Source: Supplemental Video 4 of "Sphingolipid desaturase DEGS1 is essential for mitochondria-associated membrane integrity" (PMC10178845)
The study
The authors use skin fibroblasts and tissues from patients with mutations in DEGS1, the enzyme that converts dihydroceramide into ceramide, and compare them with controls to ask what DEGS1 does for mitochondria and lipid metabolism.

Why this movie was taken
It is the second of two example movies of DEGS1 patient fibroblasts; two others show control child fibroblasts. Mitochondria of living cells are stained with MitoTracker (red in the first frame) and imaged in 3D by confocal microscopy (100x oil objective, 113 nm pixels). By the last frame they appear as Imaris surfaces, each disconnected mitochondrion in a different colour; the colours only separate objects. The caption says 1-hour imaging; the methods give one image every 16 min for 4 h. The printed clock runs from 0:00:00 to 1:07:38. Scale bar 10 µm.

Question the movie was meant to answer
What is the shape of the mitochondria in patient fibroblasts, and does the number of disconnected mitochondria change over time?

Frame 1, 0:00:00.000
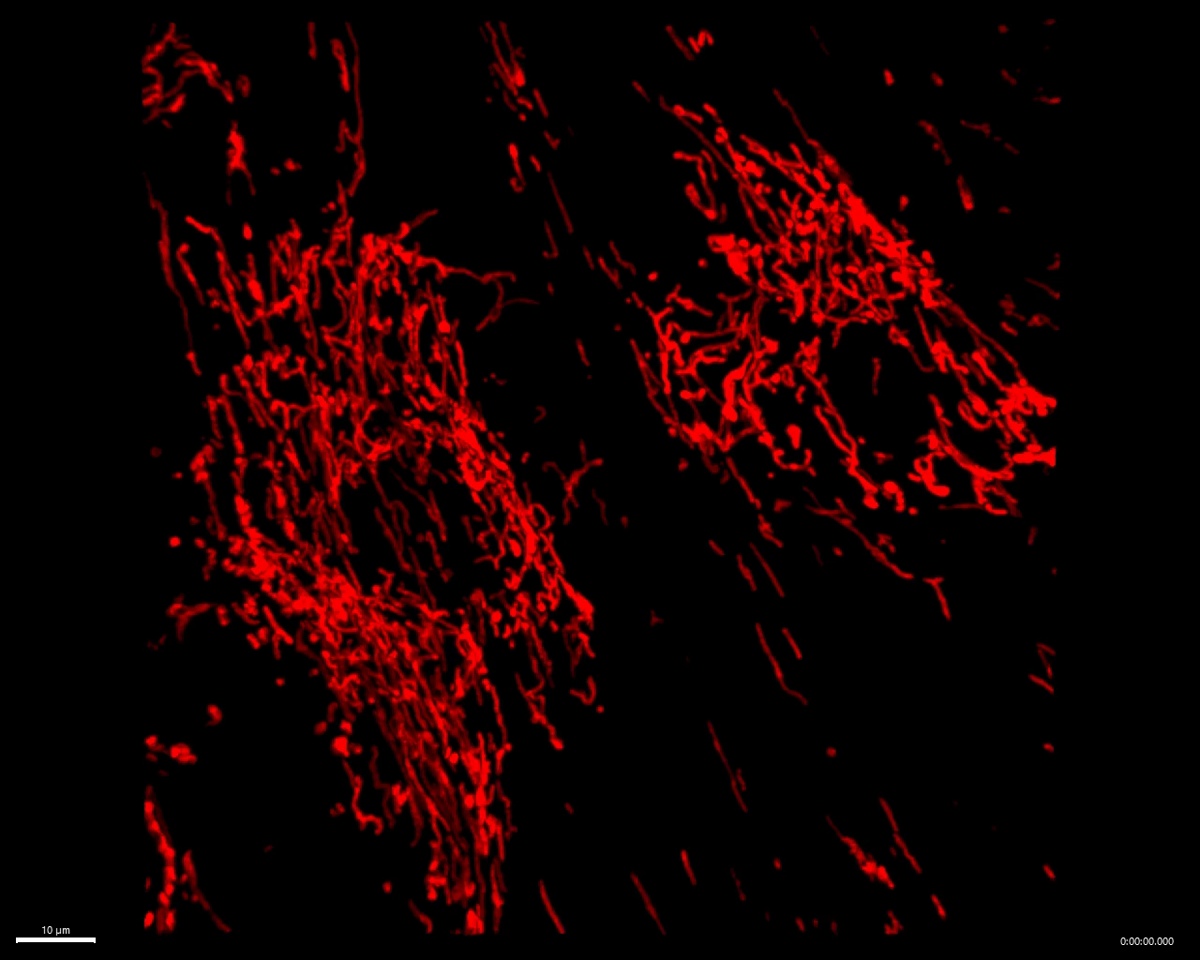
These skin fibroblasts come from a patient with mutations in DEGS1, the enzyme, located in the endoplasmic reticulum, that desaturates dihydroceramide to ceramide. Their MitoTracker-stained mitochondria normally remodel constantly: DRP1 cuts tubules, often where ER wraps them, while mitofusins and OPA1 fuse outer and inner membranes, and motors carry them along microtubules. Because this balance depends on membrane lipids, excess dihydroceramide or too little ceramide could plausibly shift it. The movie asks what shape the mitochondria take and whether the number of separate ones changes.

At the start, the network is mixed rather than wholly fragmented. Two cells dominate, each packing mitochondria around a dark oval that is probably the nucleus; the few faint tubules crossing it probably lie above or below. The left cell holds many slender, roughly parallel tubules running along its length, probably following microtubules. The right cell has thicker, curved and branched tubules, some ending in rounded swellings, beside short rods and dots. Isolated rods several micrometres long lie in the sparse surroundings, probably in thin extensions of these or neighbouring cells.

Overlapping tubules can look joined in this view, so connectivity awaits 3D segmentation. One time point cannot reveal fission or fusion rates, nor, without controls, a DEGS1 effect.

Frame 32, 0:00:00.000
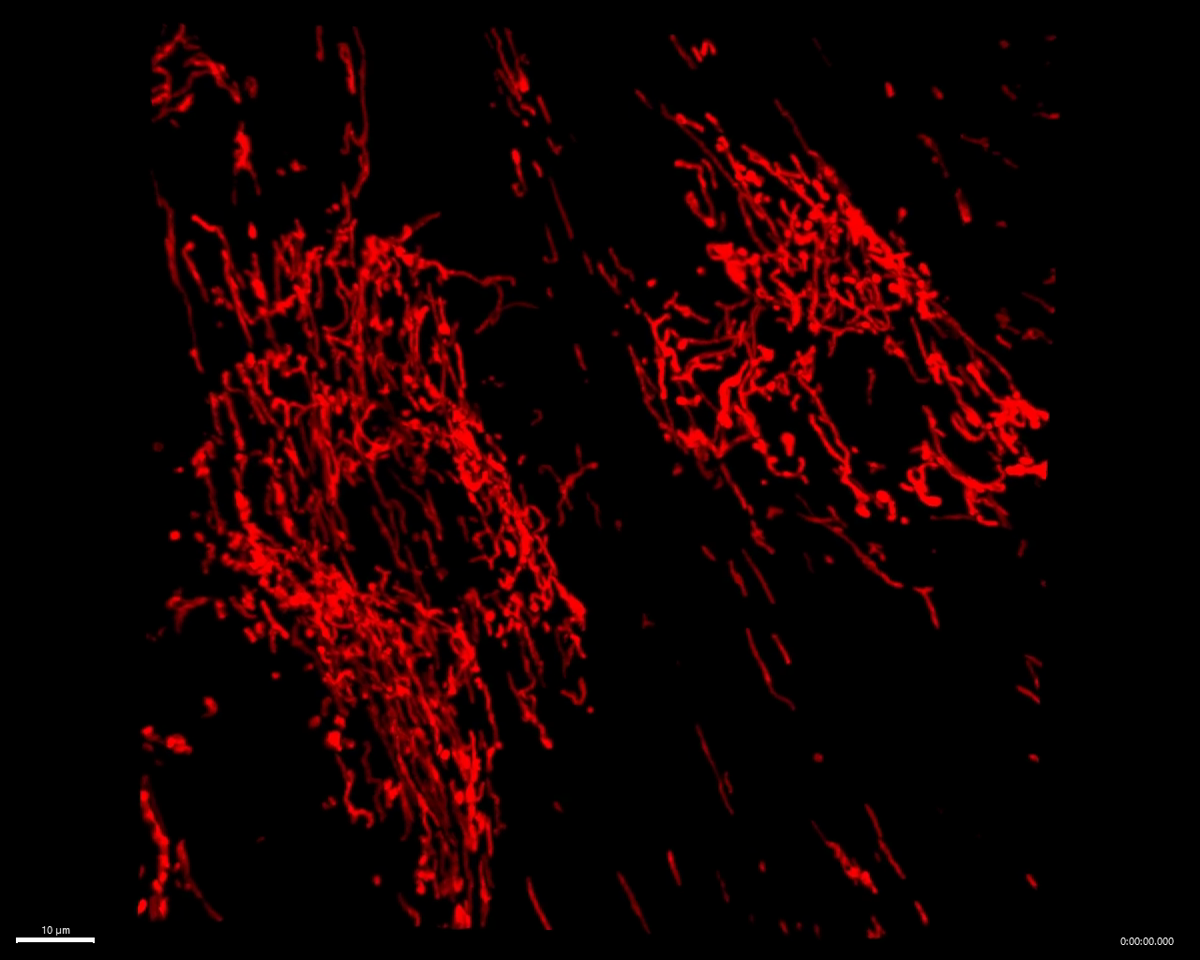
The mitochondria have not moved, divided or fused here: the clock still reads zero, and the small shifts across both cells come from tilting the 3D reconstruction of a single time point. Nothing in this interval can therefore be read as transport or remodelling.

The tilt does add a little about how the organelles are arranged. Tubules keep nearly the same neighbours in both cells, as expected if the mitochondria occupy a shallow layer, which is typical of fibroblasts spread flat on a substrate. In the right cell, the thick branched tubules beside the nucleus still look joined and the short rods and dots still look separate, so the mixed network is not just an effect of one viewing angle. The tilt is too slight, however, to prove that crossing tubules are continuous or to show whether the lone tubule over the nucleus lies above or below it.

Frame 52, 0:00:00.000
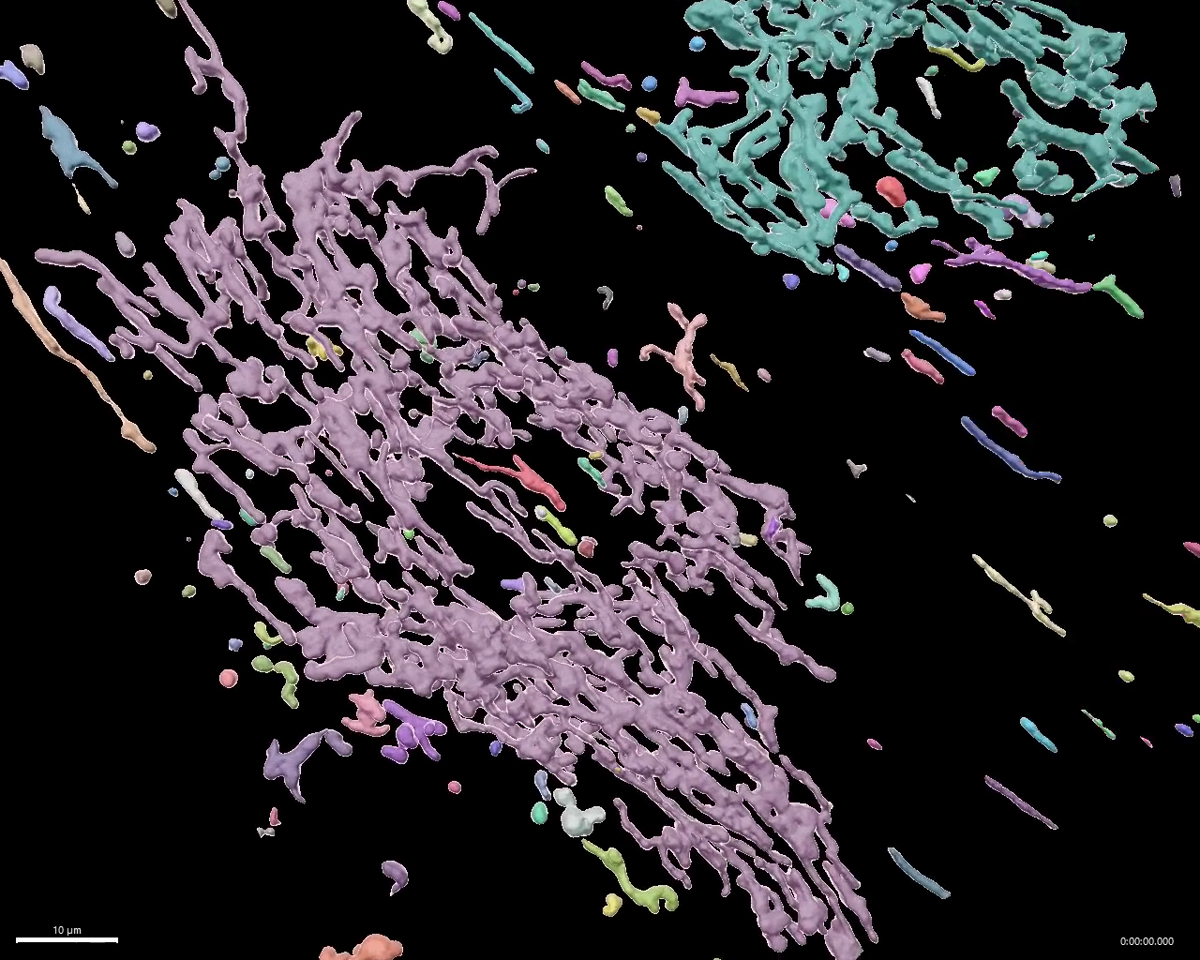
In this patient's fibroblasts, most mitochondria around each nucleus are scored as one continuous reticulum per cell, with many small separate mitochondria around it. The clock is still at zero, so this is the first time point segmented, and no fission or fusion is shown. The left cell's slender parallel tubules, which looked largely individual, mostly belong to a single object, as do the right cell's thick branches. This makes the "mixed" network of the earlier notes more connected than it appeared. The lone tubule over the right nucleus is separate, while the left nucleus is crossed by both separate and joined tubules.

Such connectivity would fit fusion keeping pace with fission, perhaps letting membrane potential and matrix contents be shared. However, the surfaces are thicker than the stained tubules, and neighbours closer than the optical resolution may be merged. The object count is therefore dominated by small, mostly peripheral pieces, and a single bridge made or lost could change it without much remodelling.

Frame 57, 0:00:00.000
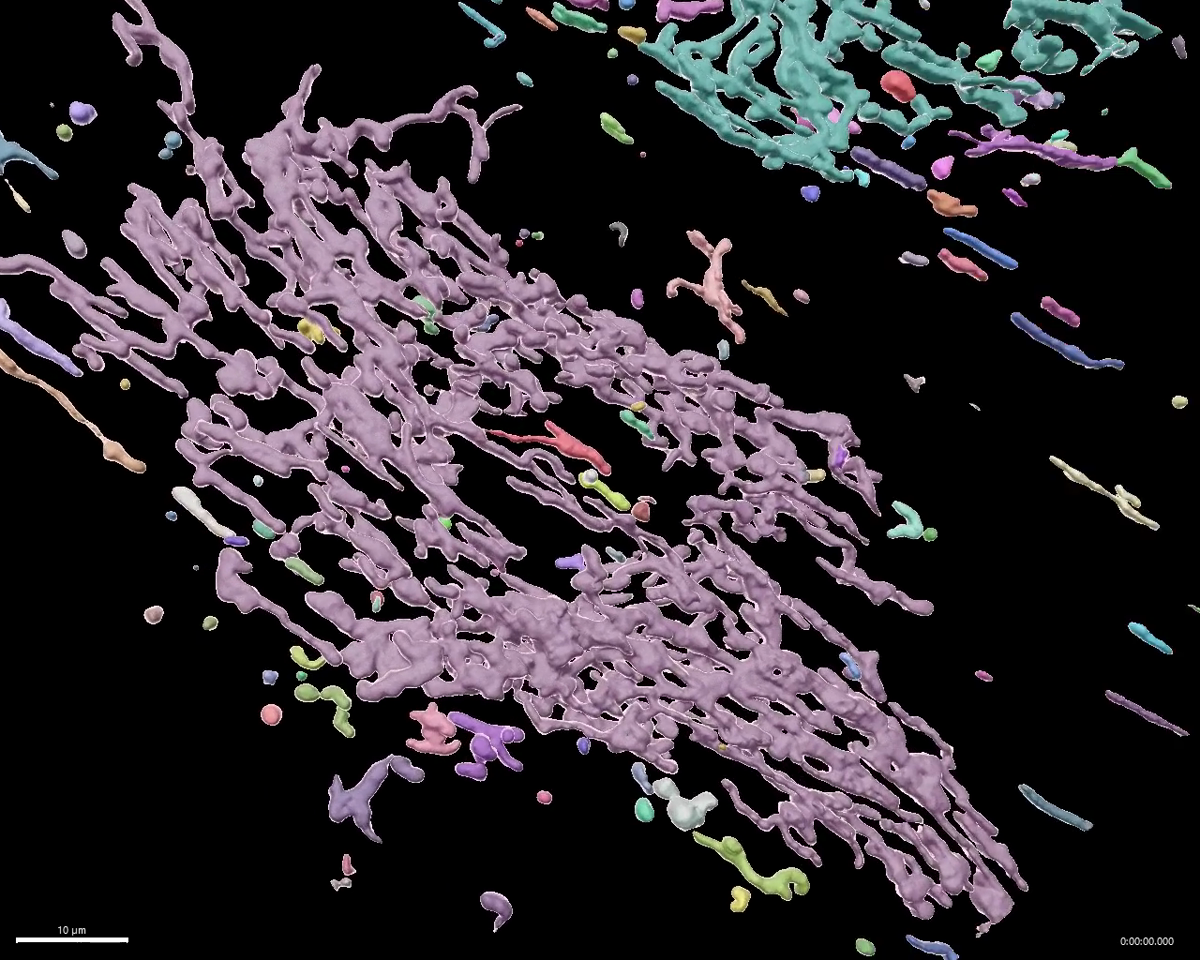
The mitochondria show no biological change: the clock is still at zero, and the same separate pieces keep their shapes and neighbours while the segmented volume is turned and enlarged. No fission, fusion or transport can be read from this interval.

The closer view does show how the left cell's reticulum holds together. Toward the cell's tapering end, long parallel tubules are joined by short side bridges, while around the nucleus the strands are looser and enclose a forked mitochondrion and a few short pieces scored as separate. In network models, one giant cluster plus many small fragments arises when tubule ends fuse with tubule sides often enough relative to fission, so a similar balance may operate here. Some bridges could still be touching neighbours merged by the segmentation. Many redundant loops would mean that cutting one bridge inside the mesh need not add an object, whereas cutting a free-ended branch would, so the count may miss internal remodelling.

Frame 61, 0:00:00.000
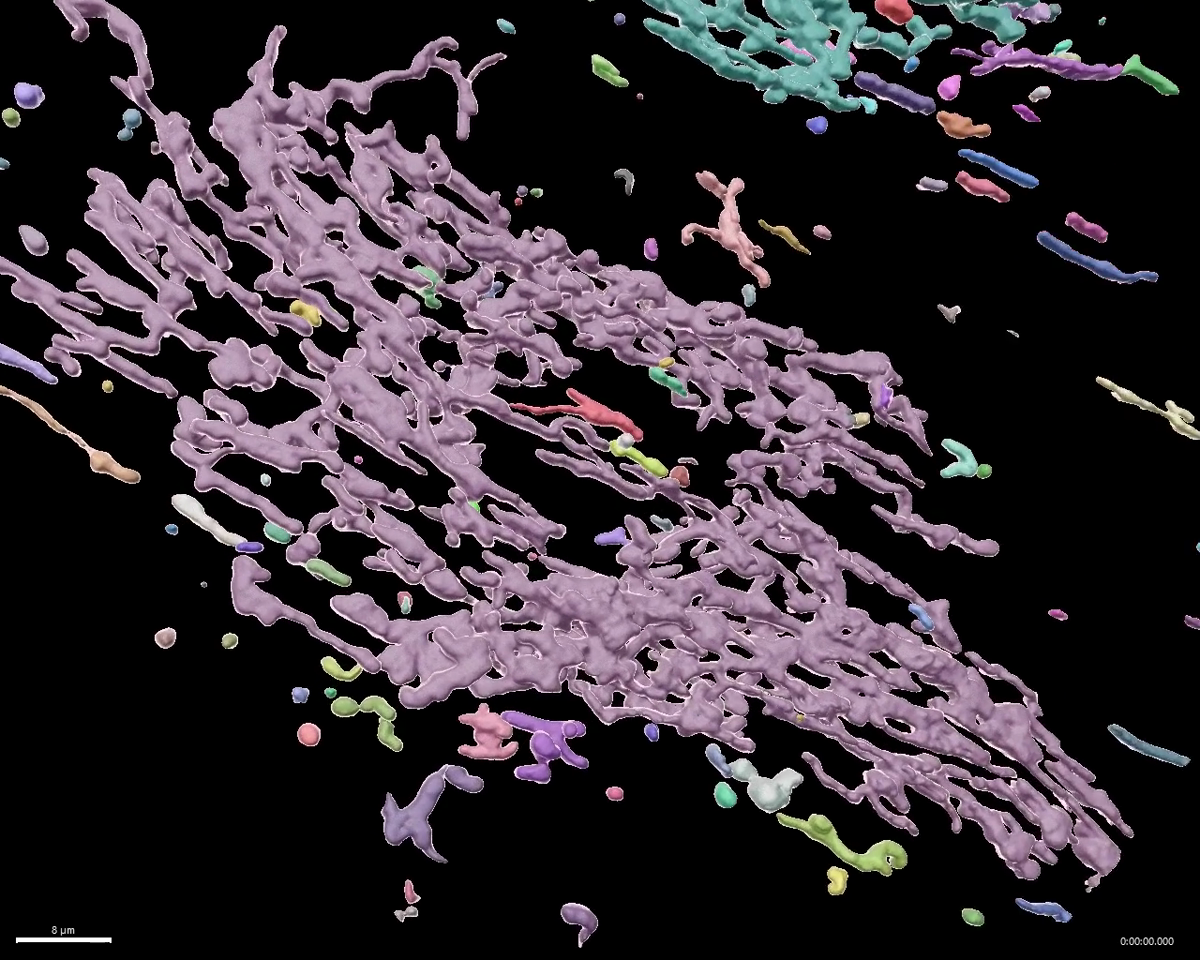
The mitochondria remain at the first time point, with the clock still at zero, so the slow turn and slight enlargement record no fission, fusion or transport.

The closer view adds a point about the separate pieces. Several lie end to end or pressed against a neighbour: a rod beside the left cell with a short piece at its tip, a bent mitochondrion with a dot at its end, and small pieces lodged against strands of the reticulum. Such pairs could be daughters of a recent fission, partners tethered before fusion, or one mitochondrion split by the segmentation at a thin or dim constriction. Only later time points could distinguish these, by showing whether partners drift apart or join. They also qualify the earlier concern about merging: the segmentation keeps some very close neighbours apart, so it may err in both directions, and small changes in object count should be read cautiously.

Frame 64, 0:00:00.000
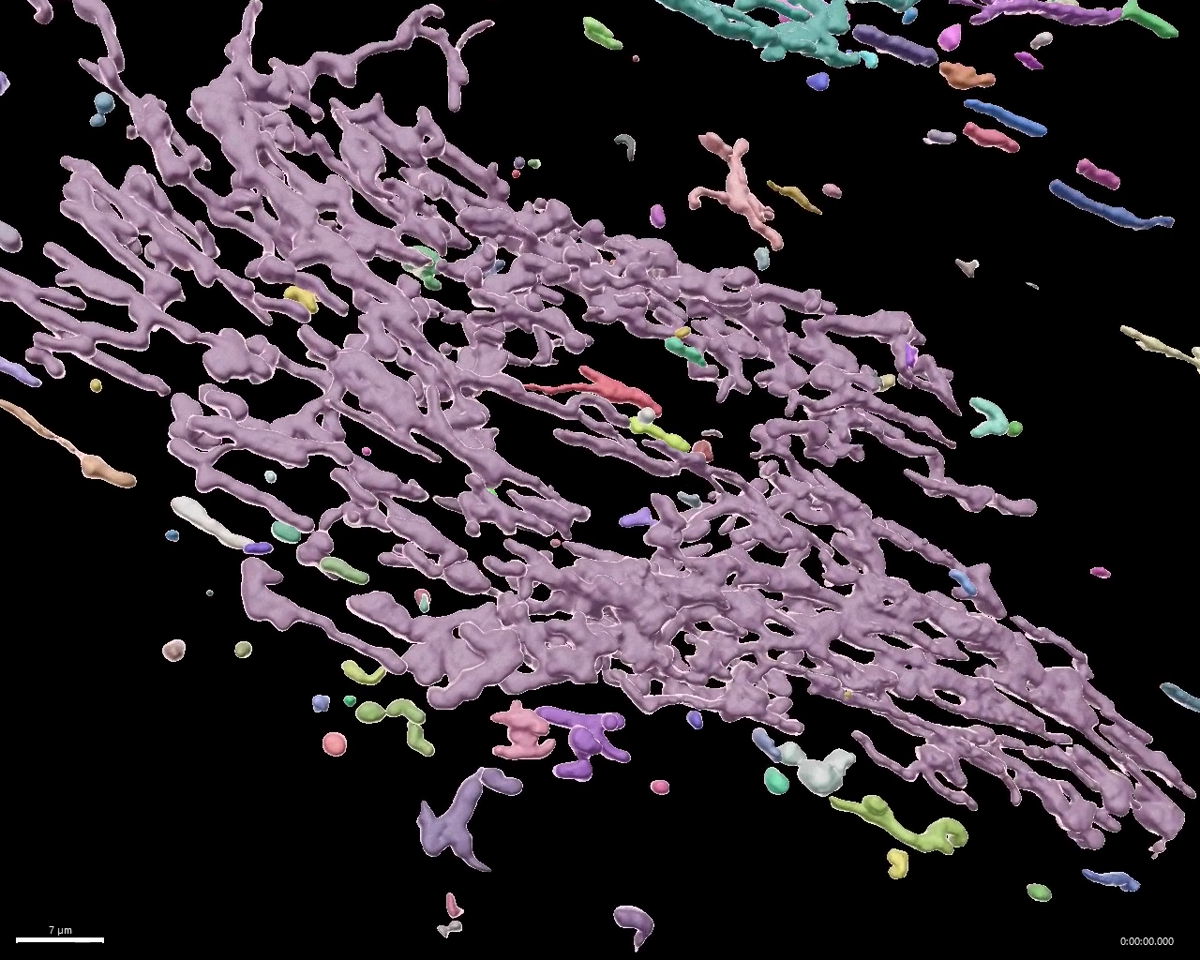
The patient's mitochondria show no biological change: the clock is still at zero, and every piece keeps its form and neighbours as the segmented volume turns and enlarges slightly. No fission, fusion or transport can be read here.

The separate mitochondria do vary in shape. Beside the left cell's reticulum, dots and short unbranched rods lie near forked pieces and one with a curled end. A forked piece could be a detached part of the branched mesh or the product of a tip fusing to another mitochondrion's side, so being separate need not mean being reduced to a dot. Piece shape and volume therefore matter alongside the count. Within the reticulum, broad slabs near the tapering end are several times wider than the thinnest strands. They are probably closely packed tubules merged by the segmentation, although swollen mitochondria cannot be excluded from surfaces alone.

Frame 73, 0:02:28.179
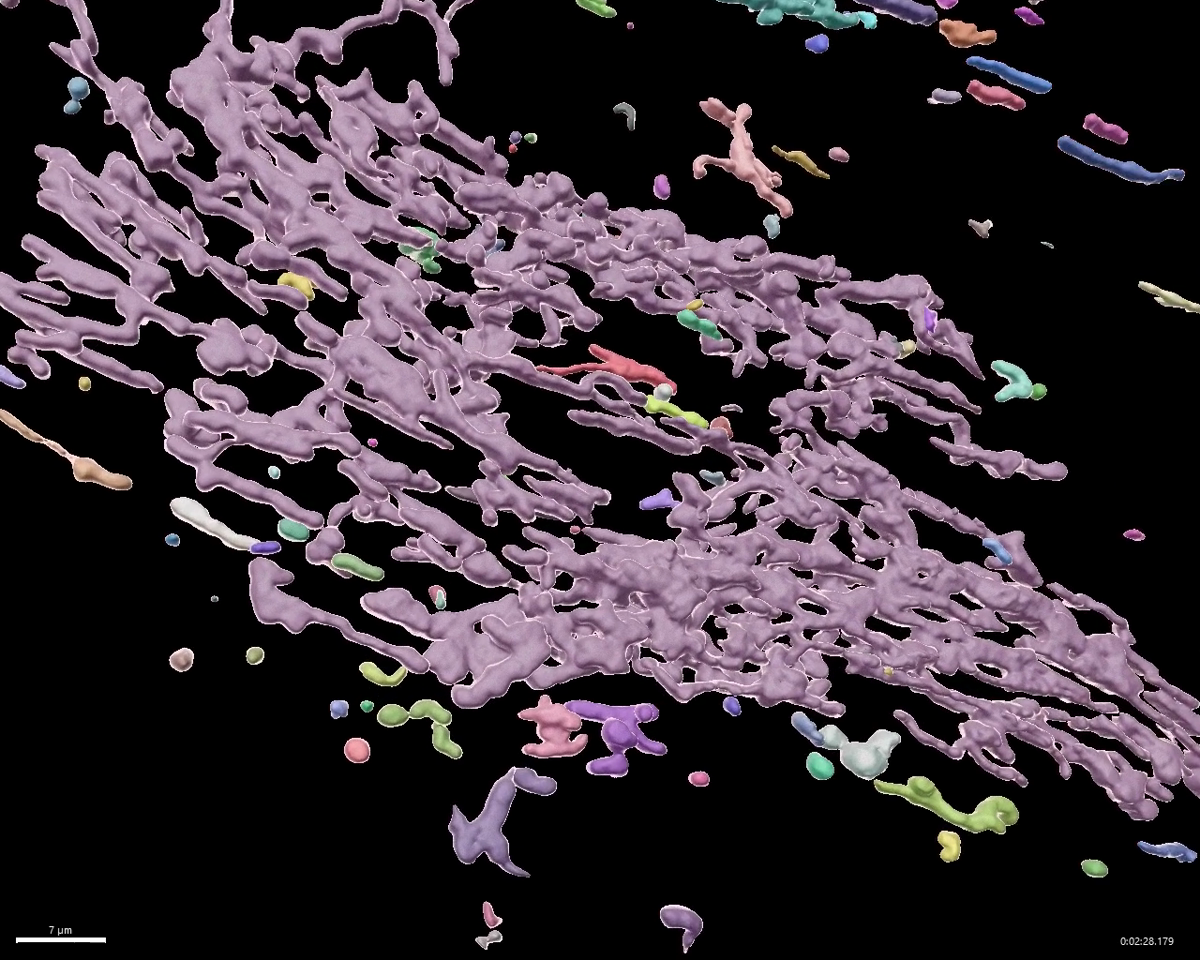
The patient's mitochondria have not been sampled again, although the clock now advances to about two and a half minutes. The left cell's reticulum keeps every bridge and gap at its tapering end, the forked piece keeps the small one touching its tip, and the short pieces lodged against the mesh stay in place while the view turns and enlarges. In other cultured fibroblasts, some mitochondria usually shift, bend, divide or fuse over two or three minutes, so identical detail in dozens of surfaces points to one held volume rather than immobile organelles. With images reportedly taken every 16 minutes, the clock is probably running between time points.

This stillness therefore says nothing about whether DEGS1 deficiency slows dynamics. At that spacing, a piece could separate and rejoin unseen, so later comparisons can show net changes in connectivity but will miss brief fission and fusion events.

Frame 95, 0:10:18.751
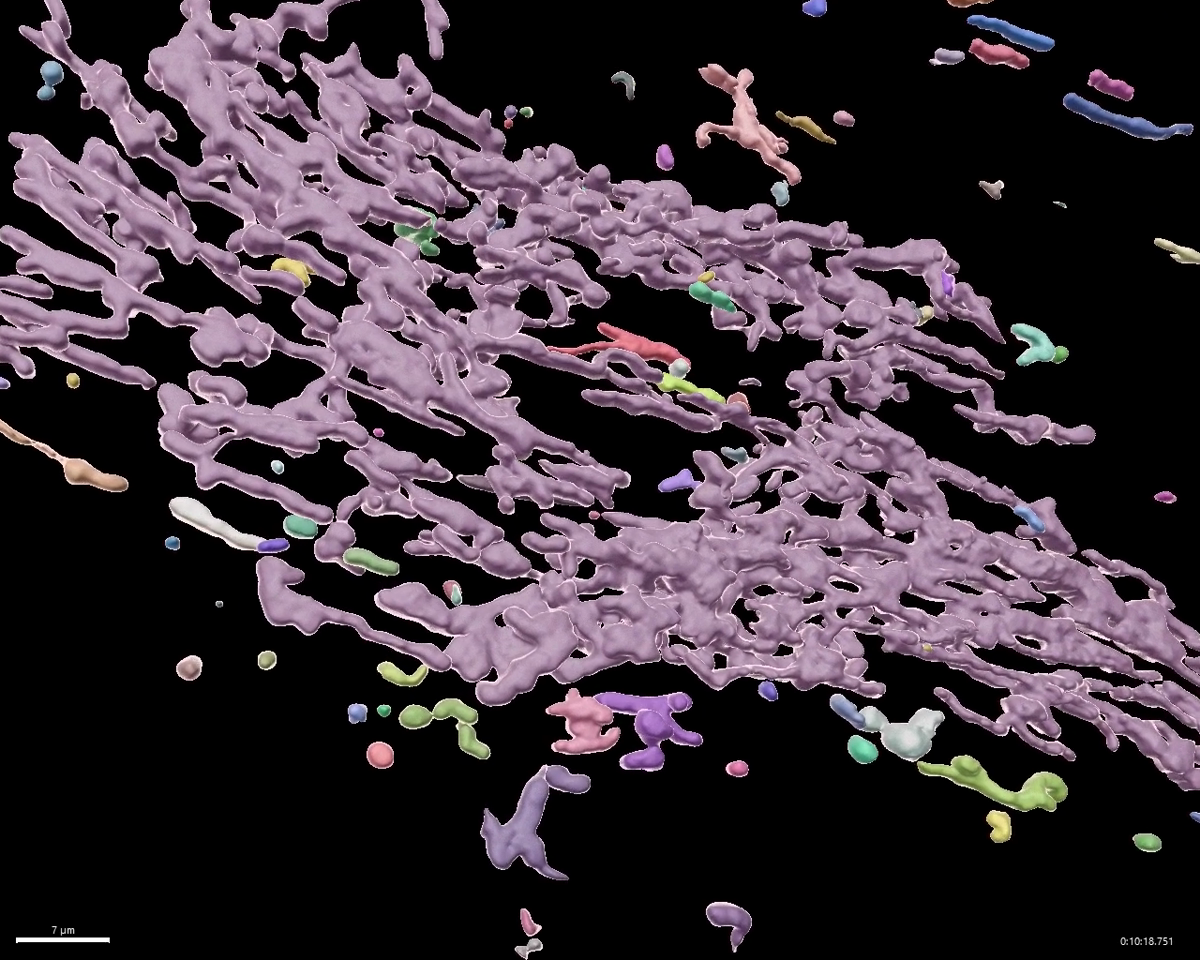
The patient's mitochondria still show no biological change, although the clock has reached about ten minutes. The forked piece beside the left cell keeps all its arms, the short pieces lodged over the nucleus keep their contacts, and the reticulum toward the tapering end keeps the same bridges and gaps; pieces leave only at the edges as the view turns and enlarges.

This strengthens the earlier reading that one volume is being held between samples. In other cultured mammalian cells, a mitochondrion typically fuses or divides every several to twenty or so minutes, and even a strongly fusion- or fission-impaired network would still bend and drift over this time. The end-to-end pairs therefore cannot be called stably tethered, nor the bridges long-lived. Whatever remodelling occurred in these ten minutes is unseen, and only its net result can appear when the next volume is shown.

